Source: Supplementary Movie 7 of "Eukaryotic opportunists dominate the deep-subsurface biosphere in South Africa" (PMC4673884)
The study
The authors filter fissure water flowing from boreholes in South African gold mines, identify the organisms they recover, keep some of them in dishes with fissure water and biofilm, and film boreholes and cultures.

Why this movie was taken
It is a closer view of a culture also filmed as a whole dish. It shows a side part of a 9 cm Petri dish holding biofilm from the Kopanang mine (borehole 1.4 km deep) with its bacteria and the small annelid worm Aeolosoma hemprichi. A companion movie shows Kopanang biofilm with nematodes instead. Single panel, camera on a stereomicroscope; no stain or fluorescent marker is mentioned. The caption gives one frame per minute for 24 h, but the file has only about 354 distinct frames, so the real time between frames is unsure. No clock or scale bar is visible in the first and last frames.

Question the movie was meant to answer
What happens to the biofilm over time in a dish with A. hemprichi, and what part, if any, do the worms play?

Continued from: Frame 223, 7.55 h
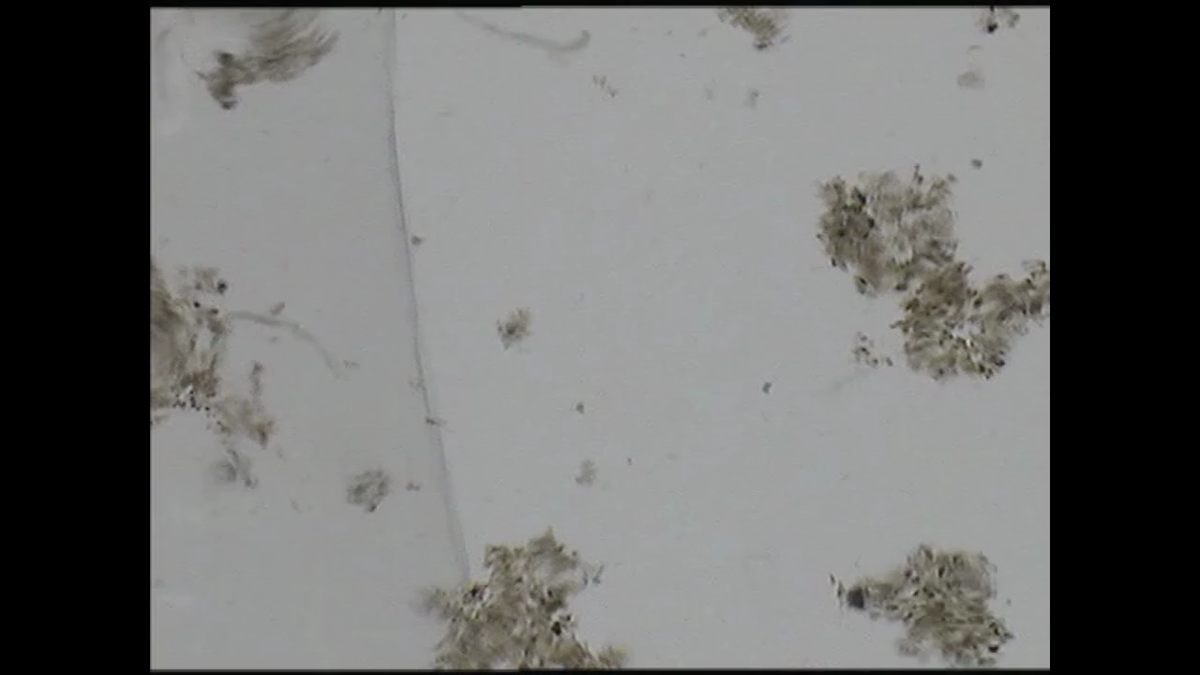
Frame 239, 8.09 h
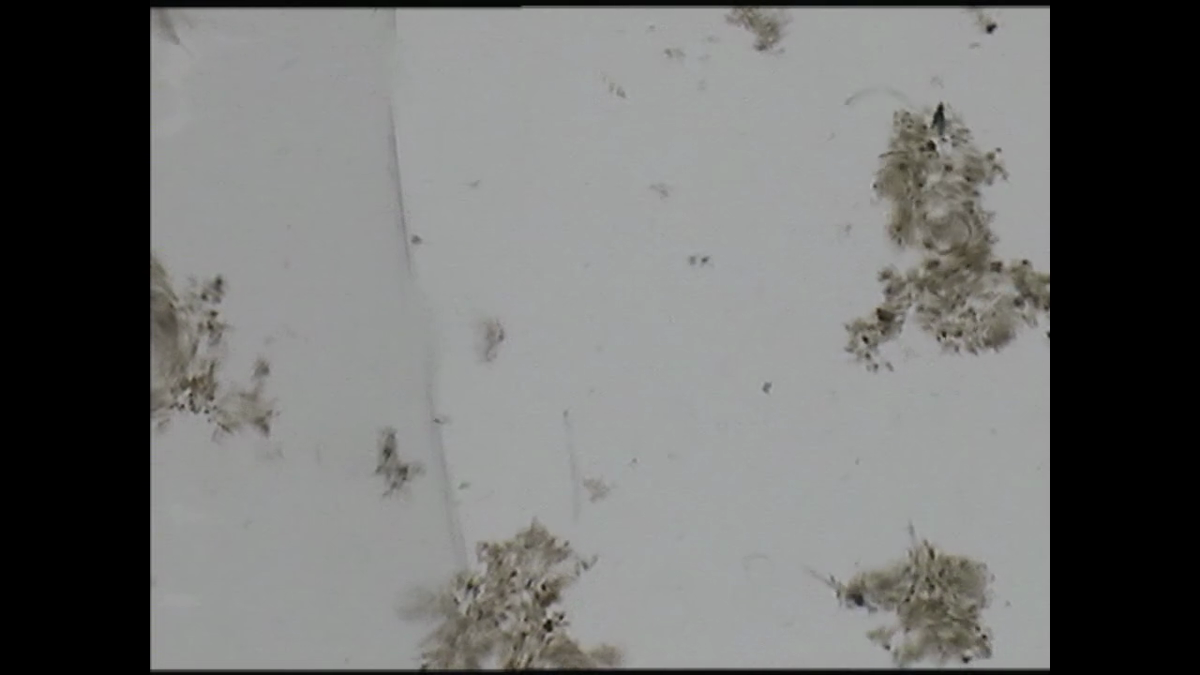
The worms now tow a whole clump into the joined right clump, the clearest delivery so far. At 7.68 h a compact, grain-rich clump, absent at 7.61 h, stands free in open floor with a worm stretched from its end to the right clump. By 7.75 h it is no longer free, and the right clump has a new arm at its lower side that lies on a floc which had resisted until now. The arm is therefore most likely this imported clump, not matrix spread from within; its exact joining fell between frames. The contact holds to 8.09 h, when the upper lobe swings away and lengthens, a worm arching from its leading end. The lower lobe and new arm stay put, as does a nearby floor grain, so this is local pulling or pushing on a pliable matrix that bends without tearing.

Outside the wall line, a loose floc beside the left clump disappears as a similar piece appears next to the small floc at 7.68 h, a worm close by; by 7.82 h the two form one. Delivery is likely but uncaught. The upper clump leaves view by 8.09 h, again export.

A whorled disc lies in the right clump's upper lobe and travels with it, so it is embedded: perhaps a coiled worm, or swirled matrix. Feeding is still unseen.

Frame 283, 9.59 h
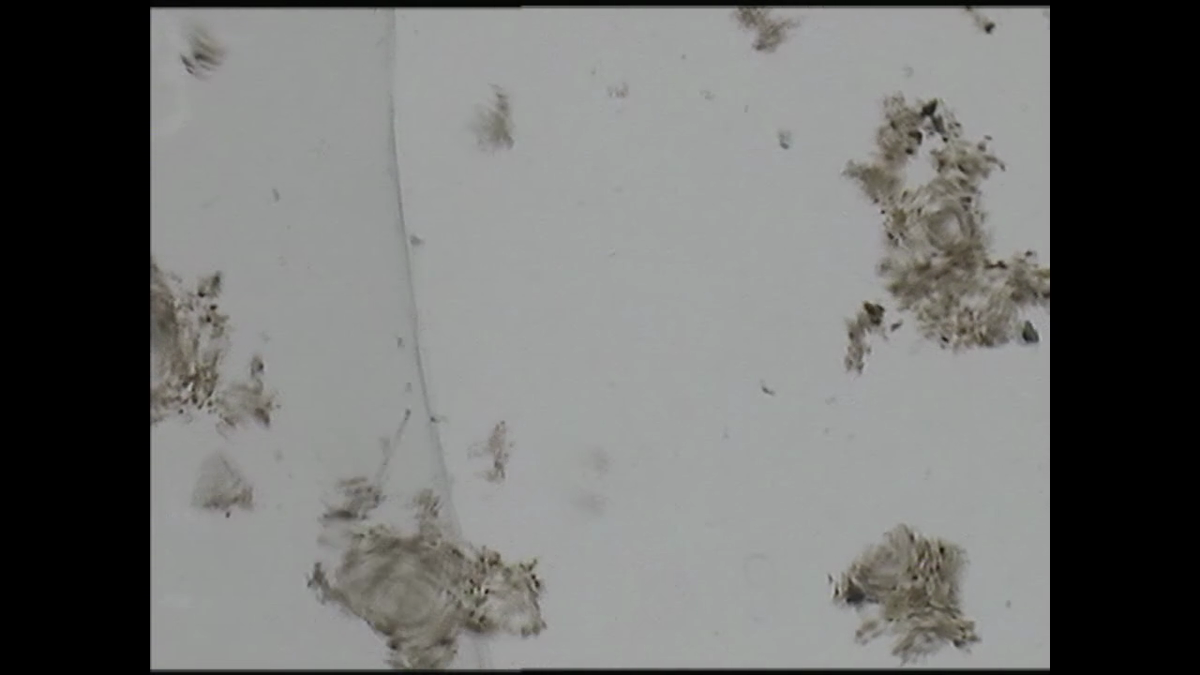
The worms keep reshaping the biofilm; one tow is caught midway, and one join proves reversible. A worm reaches the small central floc at 8.77 h; at 8.91 h the floc is partway to the lower clump with a worm alongside, and by 8.97 h it lies near that clump with a worm spanning the gap. Neighbouring grains stay put, so this was transport by the animal rather than flow.

At 9.11 h a worm lies along the piece that the right clump took up at 7.75 h. It stays joined through 9.45 h, but from 9.52 h a clear gap separates it, so that attachment failed. The older union between the clump's two main lobes holds, although its upper part has reopened.

The lower clump raises a rounded lobe at 9.04 h, pauses, then crosses the wall line by 9.45 h, and a worm projects from the outside floc it now lies against or very near.

Broad discs of concentric streaks cover the right clump's lower lobe at 8.16 h and the left clump at 9.11 h, each for one frame, and settle on the lower clump from 9.31 h. Dark grains vanish into the streaks, then the right lobe's matrix reappears nearly unchanged. That suggests matrix twisted in place and recoiling elastically, perhaps by a worm turning inside it, though something passing over it is not excluded. Feeding is still unseen.

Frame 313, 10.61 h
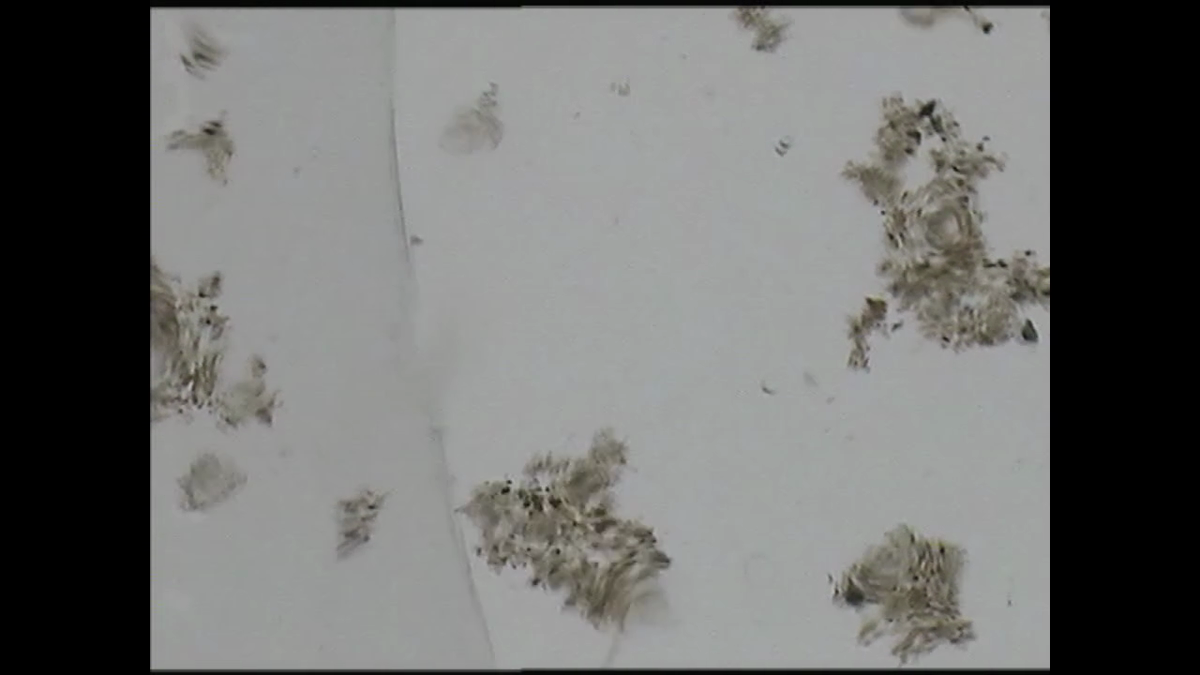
The worms carry small pieces of biofilm while still attached to them, and they also shift a whole clump. A lifted floc passes the wall line between 9.86 and 9.93 h and crosses the floor with a worm on it at 9.99 and 10.06 h. It reaches the right clump at 10.27 h, but at 10.33 h two pieces are back in open water, each with a worm attached. A piece lies along the clump again at 10.47 h, then moves off with a worm on it at 10.54 h and has left view by 10.61 h. The clump looks unchanged. Delivery therefore does not guarantee attachment, and worms can carry off what they bring.

A separate floc arrives outside the wall line at 9.65 h with a worm attached and stays there.

The lower clump drops back by 9.86 h, leaving behind a floc that lay against it, then rests. At 10.47 h it has turned upright with a worm projecting, and by 10.61 h it lies inside the wall line, having taken in or covered the small floc there. Neighbouring flocs stay put, again arguing against bulk flow.

The right clump's lobe shows a full disc at 9.65 h, and by 9.72 h its texture is restored. The lower clump's disc persists to 10.40 h beside sharp matrix, then vanishes as the clump turns; a coiled or turning worm, a raised lobe or a bubble could explain it.

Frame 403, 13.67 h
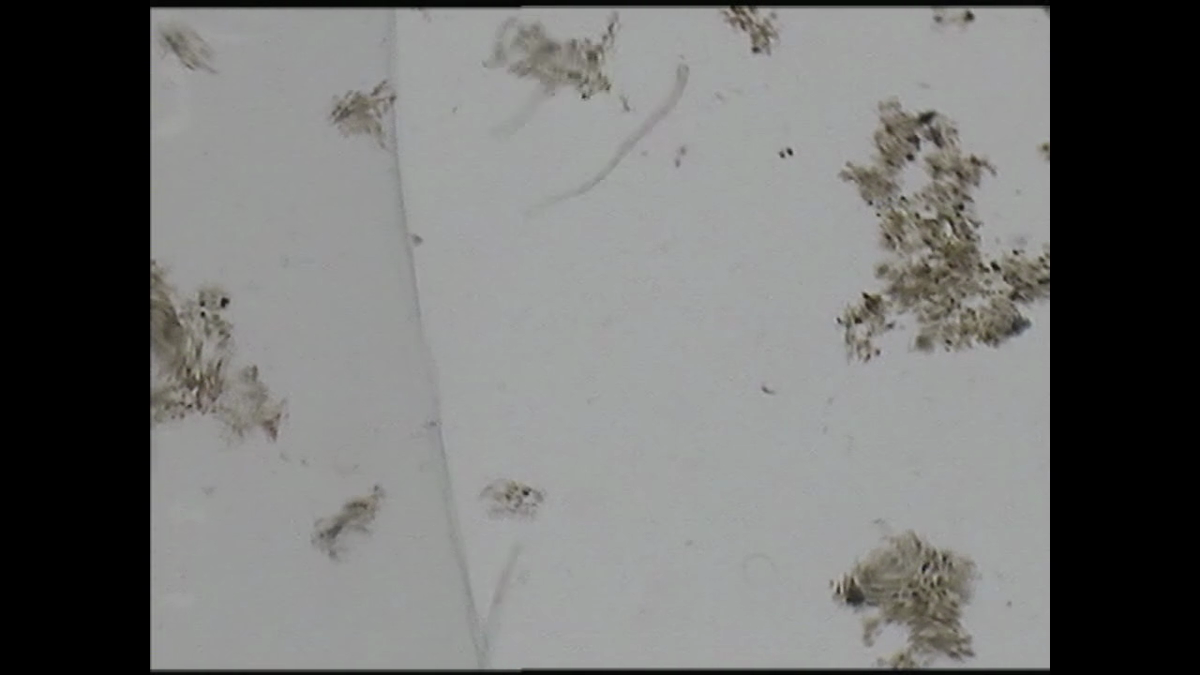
The worms move pieces in and out while the largest clump becomes a nearly stable site. The lower wall clump folds into two compact lobes by 11.15 h, stretches outward across the wall line to the outside floc at 11.29 h with a worm projecting beneath, and is gone one frame later. Such abrupt loss means export, not feeding. A small floc is left almost where one had been covered earlier, so it may be the same floc released or a torn scrap.

A worm brings that floc to the wall line at 12.51 h, with a second worm between it and the outside floc. The two flocs lie together by 12.65 h with a worm projecting, and by 12.78 h the smaller is back inside with a worm still attached. Contact lasted minutes and failed to bind them; the outside floc was left reshaped. Another outside floc shifts to the wall line by 12.85 h, and a dark grain is moved to just below the right clump, a worm on it at 12.24 and 12.44 h. A clump with worms beside it enters from above only at 13.67 h.

The right clump nearly keeps its outline for three hours, so bacterial growth adds nothing visible. At 10.95 h a worm runs into a new disc on its upper lobe, which favours worms turning inside the matrix. Its long-lasting disc is gone by 13.60 h although the matrix hardly moves, as if a coiled worm had left; a bubble remains possible.

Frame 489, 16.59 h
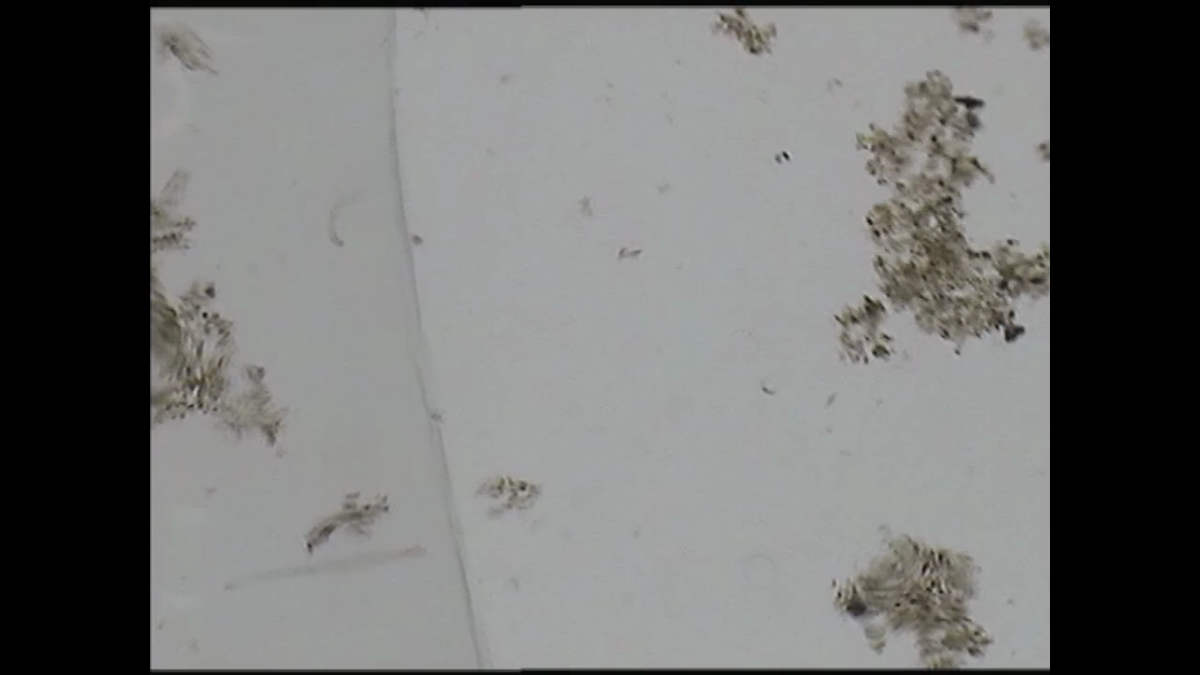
The worms continue to export loose biofilm and finally deform the right clump after hours of apparent stability. The clump that had just entered from above is gone again by 13.73 h. The floc outside the upper wall line has a worm at it at 14.48 h, crosses the line by 14.55 h with a worm still at its edge, and is gone by 14.75 h, while neighbouring flocs stay put. By 15.16 h new loose biofilm has appeared at the left clump, so import continues too.

The right clump keeps its shape when a worm touches its upper side at 15.09 h, and its texture returns after another disc at 13.73 h. From 16.39 to 16.52 h a worm stays fixed by one end to its upper side arm while the arm is drawn in and the lobe narrows; by 16.59 h that lobe has stretched away and its central opening has narrowed. The lobes stay joined, so old matrix is still pliable as well as cohesive; sustained grip may matter more than brief contact.

A dark, rounded body at the clump's lower edge moves out by 16.11 h and lies in the small grain-bearing floc after a worm crosses there at 16.32 h. It is probably a particle moved by worms, though a small animal is possible. A short, curved worm lingers for hours near the wall and then the left clump, possibly a young one, but no fission is seen. Feeding remains unresolved.

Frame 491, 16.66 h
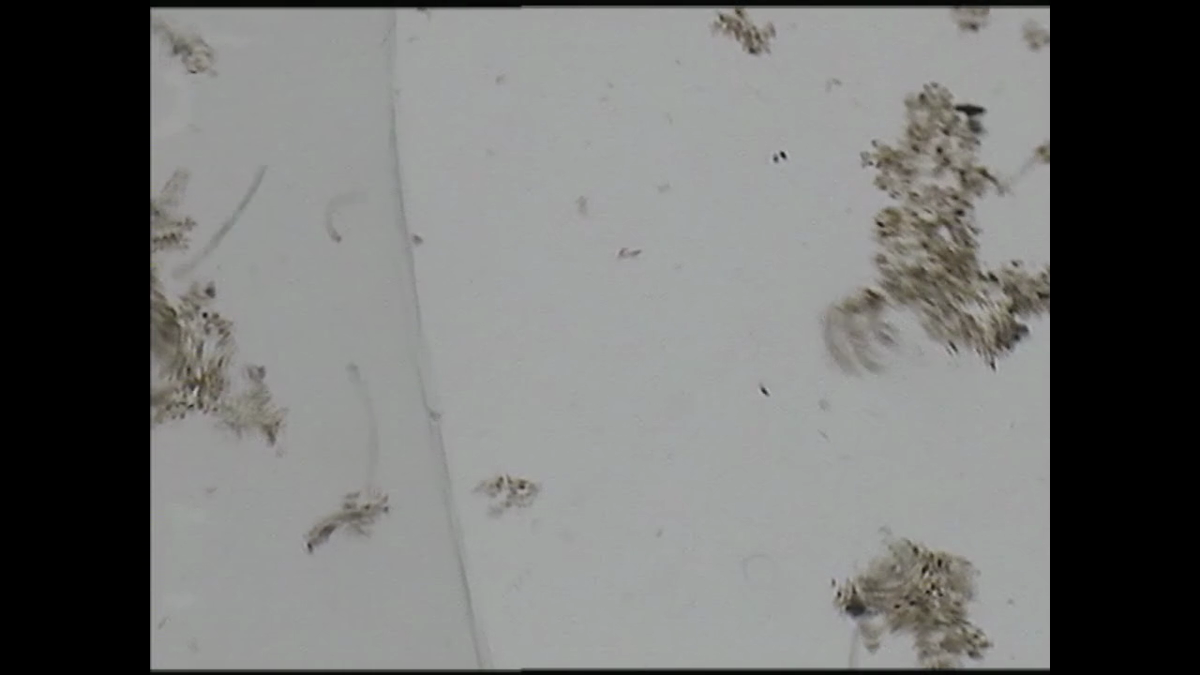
Worms are probably pulling the right clump from within or from its edge, and here the movement itself is caught during exposure. Its lower half smears into slanted streaks and the small grain-bearing floc beside it into curved ones, while floor particles nearby stay sharp, so the biofilm moved and the dish did not. The floc's blur grows with distance from the corner nearest the clump, as if it swings on a sticky hinge, perhaps of matrix too thin to see, or is turned by an unseen worm. The upper lobe has drawn back slightly, either pulled or recoiling as an elastic matrix would, and nothing tears.

A slender body, probably a worm, bridges the clump's upper side and the floc at the edge of view, but force along it is not shown. Other worms extend from the outside floc and the lower-right clump, both nearly unmoved.

These streaks look like the curved ones in the earlier discs, which supports reading the brief discs as matrix turning in place; the disc that lasted for hours still needs another explanation.

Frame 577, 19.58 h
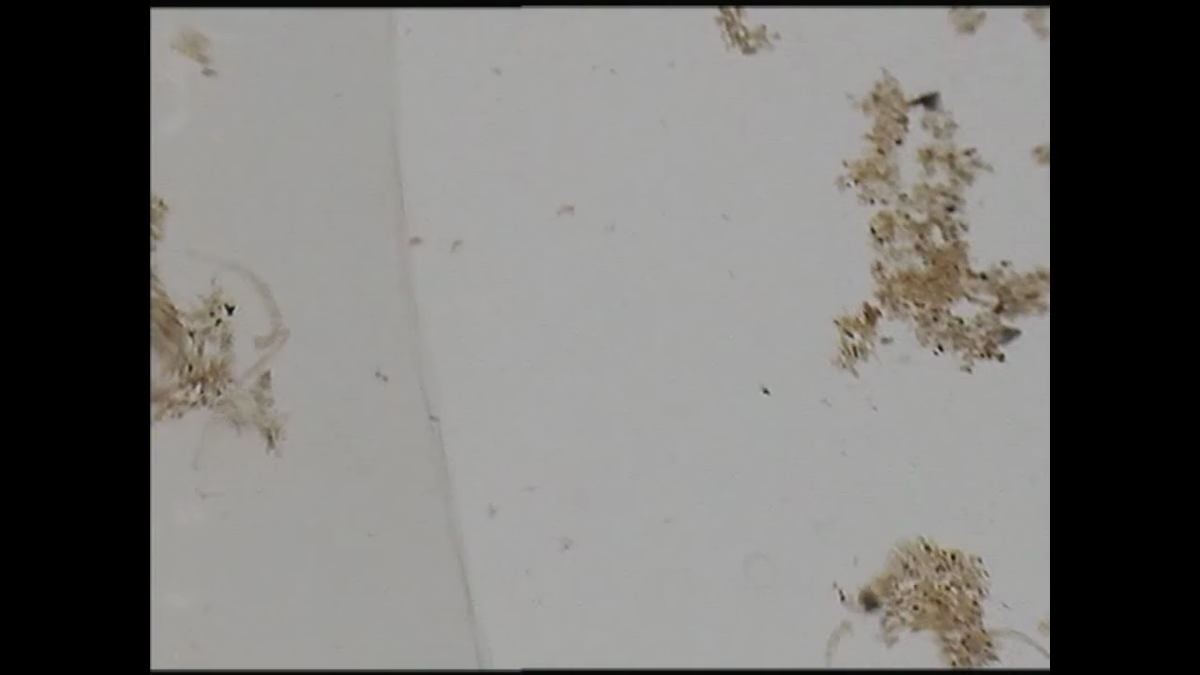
The worms clear the last loose biofilm near the wall, handle the small floc beside the right clump, and later that clump reopens. A floc brought in outside the wall by 17.07 h is moved to the left clump's edge by 17.27 h with a worm on it. A worm reaches the inner of the two wall flocs at 18.15 h; at 18.22 h the floc lies drawn out with the worm, and by 18.29 h only a scrap remains nearby. The outer floc unfolds at 18.22 h and vanishes between 18.49 and 18.56 h. No visible clump enlarges to match, so export is likelier than rapid consumption.

The right clump's motion has settled by 17.00 h. From 17.75 to 17.88 h a worm fixed to the grain-bearing floc gathers it into a ball and moves it off its corner, after which it lies back in place, so it is loosely held and handled repeatedly. A disc covers the clump's base at 17.47 h and again at 19.51 h, and most of its texture returns each time.

The clump otherwise holds nearly still until a worm extends from its upper side at 19.10 h. By 19.17 h its upper lobe has split into two limbs, one drawn away with the elongated grain, while the base stays put. This suggests local tearing of a weak seam, though the pull itself is unseen. The browner tint affects all clumps at once, so it is probably a camera or lighting shift rather than mineral change.

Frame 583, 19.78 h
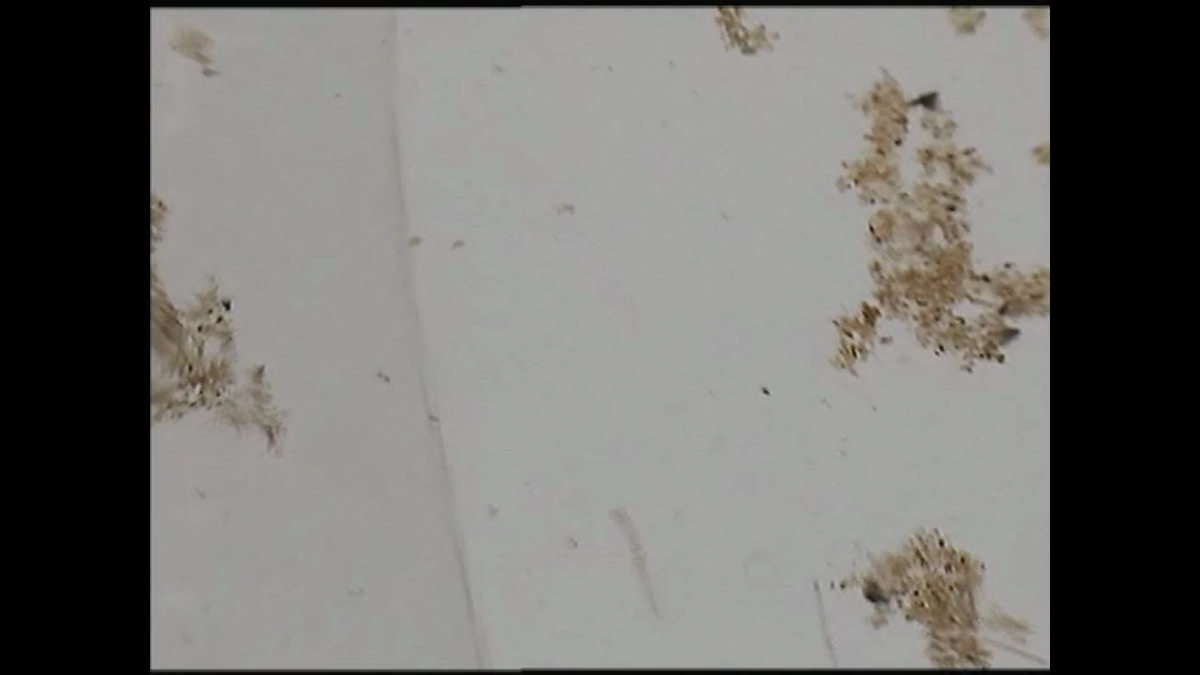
The worms now spend much of their time travelling unburdened between biofilm pieces, and only one clump visibly responds. The worms beside the left clump have left it by 19.65 h without shifting it. At 19.68 h two worms lie extended across bare floor with no floc attached. Surface aeolosomatids glide on cilia in this posture, so these are probably animals moving between patches.

The lower-right clump is being worked locally. A loose floc enters at its outer side by 19.65 h with a slender worm just below, then lies slightly closer at 19.78 h; towing is likely, but attachment is not shown. By then the clump has narrowed and turned a little, and its trailing grains have swung outward with a worm near their tip, while floor particles nearby stay put.

The right clump's two upper limbs stay apart without recoiling, which suggests lasting rearrangement of the matrix rather than elastic stretch. Feeding remains unseen.

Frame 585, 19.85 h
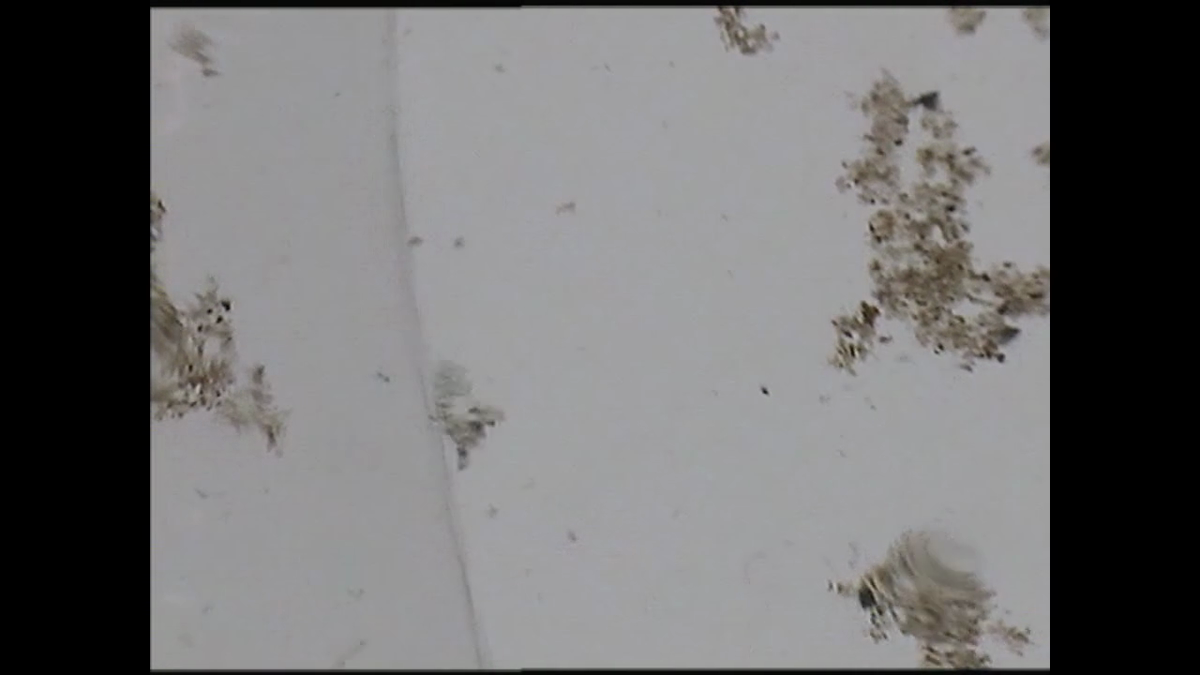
The worms probably bring new biofilm into the centre, though none is clearly seen carrying it. A loose, partly blurred floc now lies against the wall line on floor that was bare at 19.78 h. The left and right clumps lose no matching piece, so it was probably imported from out of view or from the water above. Arrival this fast rules out growth, and the unmoved floor particles beside it argue against a general current.

The lower-right clump is probably being turned. Concentric streaks replace its sharp upper edge and its dark grain has shifted slightly, while nearby floor particles stay sharp; an out-of-focus bubble or coiled worm could also produce the arcs. The loose floc still lies at its outer side, but binding is not shown. Both worms on bare floor have moved off, consistent with brief visits.

The right clump keeps its shape, and all the biofilm loses its brown tint together, supporting a camera or lighting shift rather than mineral change.

